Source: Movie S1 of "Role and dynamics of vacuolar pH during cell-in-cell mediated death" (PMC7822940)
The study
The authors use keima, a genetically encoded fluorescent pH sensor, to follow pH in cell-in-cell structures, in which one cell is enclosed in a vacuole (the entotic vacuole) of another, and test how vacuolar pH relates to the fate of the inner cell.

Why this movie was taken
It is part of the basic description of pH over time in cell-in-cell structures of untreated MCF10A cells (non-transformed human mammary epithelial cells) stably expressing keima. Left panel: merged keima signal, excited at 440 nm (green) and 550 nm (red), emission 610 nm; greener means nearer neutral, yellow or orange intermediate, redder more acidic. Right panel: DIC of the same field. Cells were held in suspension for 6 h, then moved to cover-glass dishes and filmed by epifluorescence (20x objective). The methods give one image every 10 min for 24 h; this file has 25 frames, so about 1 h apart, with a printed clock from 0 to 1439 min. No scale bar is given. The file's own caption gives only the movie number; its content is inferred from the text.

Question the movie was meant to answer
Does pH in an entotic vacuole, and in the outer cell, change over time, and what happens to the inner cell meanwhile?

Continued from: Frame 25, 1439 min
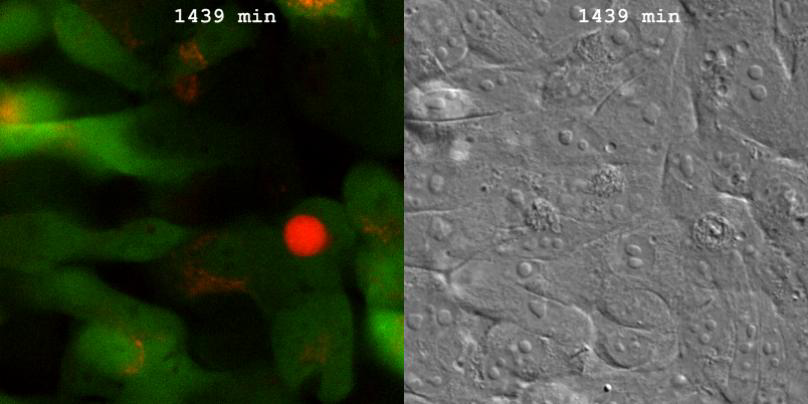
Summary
Entosis places one living cell inside a neighbour's vacuole. In earlier work, LC3 lipidation and lysosome fusion then acidify the vacuole and bring in lysosomal enzymes before the inner cell dies [PMC10907354], and keima reports the acidification. Here the re-adhering MCF10A cells spread and closed most gaps within about three hours. A first apparent inner cell was already strongly acidic when it entered view at 60 min. It lost about a third of its area between 120 and 360 min with its total 550 nm signal nearly unchanged, became irregular by 480 min and condensed to a small residue by 600–780 min. From 600 min its 440 nm signal rose, so by 840–1079 min it read as less strongly acidic.

A second pair had a sharply bounded inner compartment of intermediate signal from about 480 min. Between 720 and 780 min it turned strongly acid-weighted and its keima-filled area grew about 1.7-fold, while its DIC contrast flattened. By 960 min a dense corpse lay beside clear fluid, and keima filled both. The host reshaped the vacuole into a teardrop at 1020 min, rounded it by 1140 min, and carried a smaller, still acidic vacuole to 1439 min. Several bright near-neutral spheres never proved to be enclosed.

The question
Partly. Vacuolar pH does change. In the one pair followed through the transition, an intermediate plateau gave way to strong acidification within about an hour (720–780 min), then held for about eleven hours (960, 1140 and 1439 min), without lasting recovery. The older corpse shows that the late phase need not be constant: strongly acidic to about 540 min, it then shifted part of the way back while staying acid-weighted. In the study's Movie S2, one bright compartment goes from near neutral to acid-weighted and back over about nine hours, so fluctuation is not peculiar to this corpse. The second inner cell apparently died around its acid step and condensed, but was not fully digested. Hourly frames cannot order death and acidification. Host cytosol showed no visible acidification, though small shifts would be missed and its acidic puncta vary. The merged display is uncalibrated and partly clipped, overlap can mask pH, and internalization was not seen.

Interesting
1. The inner cell's membrane may fail close to acidification: keima reported acid as DIC contrast collapsed (780 min), and later filled fluid beyond the corpse (960 min). Sensor release is likely, its order unknown. Minute-scale imaging with a membrane-integrity dye and a vacuole-membrane marker, with and without bafilomycin, would test whether acid causes the rupture.

2. The older residue regained 440 nm signal (600–1079 min) while acidic puncta around its probable host's nucleus became about five times more extensive (780–1079 min). That host has almost no cytosolic keima, so neither change is easily explained by its own sensor. The vacuole may lose some acidity as it passes corpse keima to host lysosomes, but the puncta could belong to a neighbour, and autofluorescence could raise the 440 nm signal; confidence is low to moderate. Mixing keima-positive cells with unlabelled LAMP1-tagged hosts, with a calibrated ratio, and inhibiting PIKfyve, which supports endolysosomal fission [PMC10803372], would test this.

3. The second vacuole stayed acidic, with no visible cytosolic leak, through stretching, apparent host rounding (1200 min) and crawling. I am fairly sure of the deformation, but less sure that no leak occurred. A galectin-3 damage reporter, with actomyosin inhibition, would show whether host forces injure and repair the membrane.

